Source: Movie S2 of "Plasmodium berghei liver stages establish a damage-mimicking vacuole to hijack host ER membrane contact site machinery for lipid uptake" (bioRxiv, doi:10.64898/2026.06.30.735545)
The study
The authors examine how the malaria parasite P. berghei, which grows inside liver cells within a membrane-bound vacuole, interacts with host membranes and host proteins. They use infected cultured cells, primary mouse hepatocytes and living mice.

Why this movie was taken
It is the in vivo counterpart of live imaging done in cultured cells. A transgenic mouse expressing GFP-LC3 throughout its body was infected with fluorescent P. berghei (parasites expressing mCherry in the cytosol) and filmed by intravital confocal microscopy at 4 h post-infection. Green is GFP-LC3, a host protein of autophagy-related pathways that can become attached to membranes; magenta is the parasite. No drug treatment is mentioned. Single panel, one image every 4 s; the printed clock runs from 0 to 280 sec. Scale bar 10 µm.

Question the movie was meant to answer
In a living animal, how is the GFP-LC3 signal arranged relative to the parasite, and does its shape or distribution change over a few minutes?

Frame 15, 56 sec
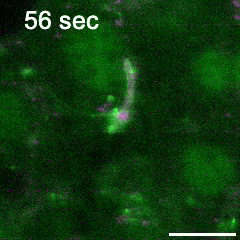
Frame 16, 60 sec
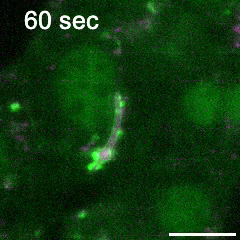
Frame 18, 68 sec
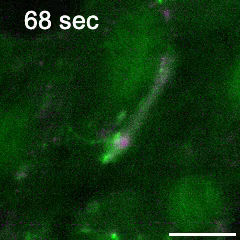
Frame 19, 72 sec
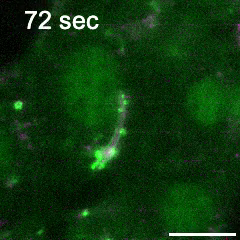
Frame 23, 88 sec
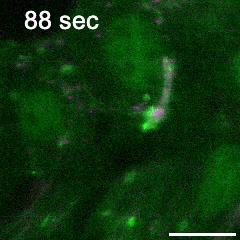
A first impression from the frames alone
Long, thin LC3-marked strand repeatedly leaves the clustered vacuole end along nearly the same path in living liver. Frames show: a faint curved GFP-LC3 strand about 6-12 µm long starts at the cluster in frames 15, 18, 23 and 51 and is traced again at 63-64. It carries no clear mCherry. A faint line also lies near the distant vesicle in frame 30, so the far part may recur for over two minutes. Inference: a lasting membrane tubule of the vacuole (or a host tubule docked on it) lies mostly outside the main focal plane. Such a tubule would greatly increase the vacuole's contact with the host cell in vivo. It might be a static conduit here rather than the rapidly remodelled tubules of cultured cells, but the sampling cannot show this.

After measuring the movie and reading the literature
Malaria vacuole sends a thread into liver cell
In one infected liver cell of a living mouse, a thin LC3-marked thread runs at least 11 µm from the end of the malaria parasite's vacuole, its far part lying on nearly one path for most of a 280-second movie, and the paper itself marks this thread with arrows.

The strand's membrane identity cannot be tested here: there is no vacuole or plasma-membrane marker, no z-stack, and only one strand at one parasite in one intravital movie.

What is seen is solid. Four hours after infection, a thin GFP-LC3 line leaves the LC3-rich end of the vacuole, by eye in frames 15, 18, 23, 51, 52, 63 and 64. After alignment on the vacuole, averages show a curved line passing a dark inclusion and reaching the side of a distant LC3 vesicle. The traced part is 11.5 µm, perhaps 16 µm with its faint extension.

The far part beats its own frame's random controls in 66 of 71 frames, or 61 of 66 not used for tracing. The near part does so in 45, the middle in 42, and all three together in 27. In averaged blocks the near part is not significant in several. Far and near parts are clearer when a deeper body comes into focus. Thus 'repeatedly leaves' is probably 'repeatedly comes into focus', but renewed growth of the near part is not excluded. The far part holds its place within about 0.14 µm s.d. relative to the distant vesicle.

The likely identity is a tubule of the vacuole membrane. Such tubules occur in the cultured cell of Movie S1 and in primary hepatocytes. One result goes against this for the far part: background green is often higher on one side of it, as a border between two cells would give, although vesicles and a nucleus on that side could also do so. A docked host tubule is also possible. Lack of mCherry does not decide, since mCherry is inside the parasite.

The source paper already reports the strand: Figure 1D shows it with arrows at its near and far parts, as vacuole tubules in a living mouse. The supplement has nothing more on it. LC3-positive network tubules were filmed in gfp-lc3 mice in 2017, with later-stage examples in the passages read.

What remains is small: one far segment that hardly moves for minutes, in a movie whose legend speaks of 'formation'. It does not establish steadier tubules in liver than in culture. In Movie S1 at matched scale and sampling, about half the tubule pixels are matched after 220 s, and 22-38% of the starting pixels stay occupied in at least 90% of frames. A conduit role, and any gain in contact with the host cell, are untested. The observation stands; its interpretation is likely but partly supported; novelty is low.

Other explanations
1. Cell border or canaliculus for the far part, about 15%, raised after a further test. For: it runs between two nuclei, and over most of its length the green level 4-8 px away is higher on one side (about 37-46) than the other (about 30-43); typically 2-8 levels. Against: at the far end the nearest values are about equal; vesicles and a nucleus lie on the brighter side and could cause the step; the line curves and joins the middle part in 23 and 51-53.
2. Host lysosomal or autophagic tubule docked on the vacuole, about 8%. For: LC3 alone cannot separate it; a large LC3 vesicle lies beside the far part. Against: it joins the cluster. Untested: needs markers.
3. Noise, scan line or motion artefact, under 2%. Against: 66 of 71 frames for the far part, while the image drifted by tens of pixels. The short streak near the cluster in frame 15 may be partly scan-line noise.
4. Separate tubules re-using one track, or two structures that overlap in projection: not excluded for near and middle parts, which are missing by the test in 26 and 29 of 71 frames.

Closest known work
Nearest: PMC5438358 (Agop-Nersesian 2017), passages read: intravital movies of gfp-lc3 mice with P. berghei show LC3-positive tubules of the tubovesicular network. Same: reporter, host, structure. Differs: intravital examples in those passages are 25-44 h; tubules called motile, clusters rather static; early network (1-3 h) shown in culture.
PMC5995216 (2018 review), passages read: dynamic tubules and stationary clusters; no 4 h in vivo case in those passages.
PMC8236947 (P. vivax), passages read: fixed-cell tubules; other species.
Grützke 2014 was not opened.
Left as new, beyond the source paper: only that one far segment stays on its path for minutes.

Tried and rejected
A check failed on the scale bar; rerun as 18. Mean path contrast rejected as unspecific (one control 9.5). Whole strand visible throughout: rejected, all three parts in 27 of 71 frames. 'No consistent green step across the line', from four patches in a check, is withdrawn: denser profiles show a frequent step. 'In vivo tubules are stiller than cultured ones': rejected as unsupported, since part of the Movie S1 network also persists. Sheared frames 18 and 30 judged by eye only.

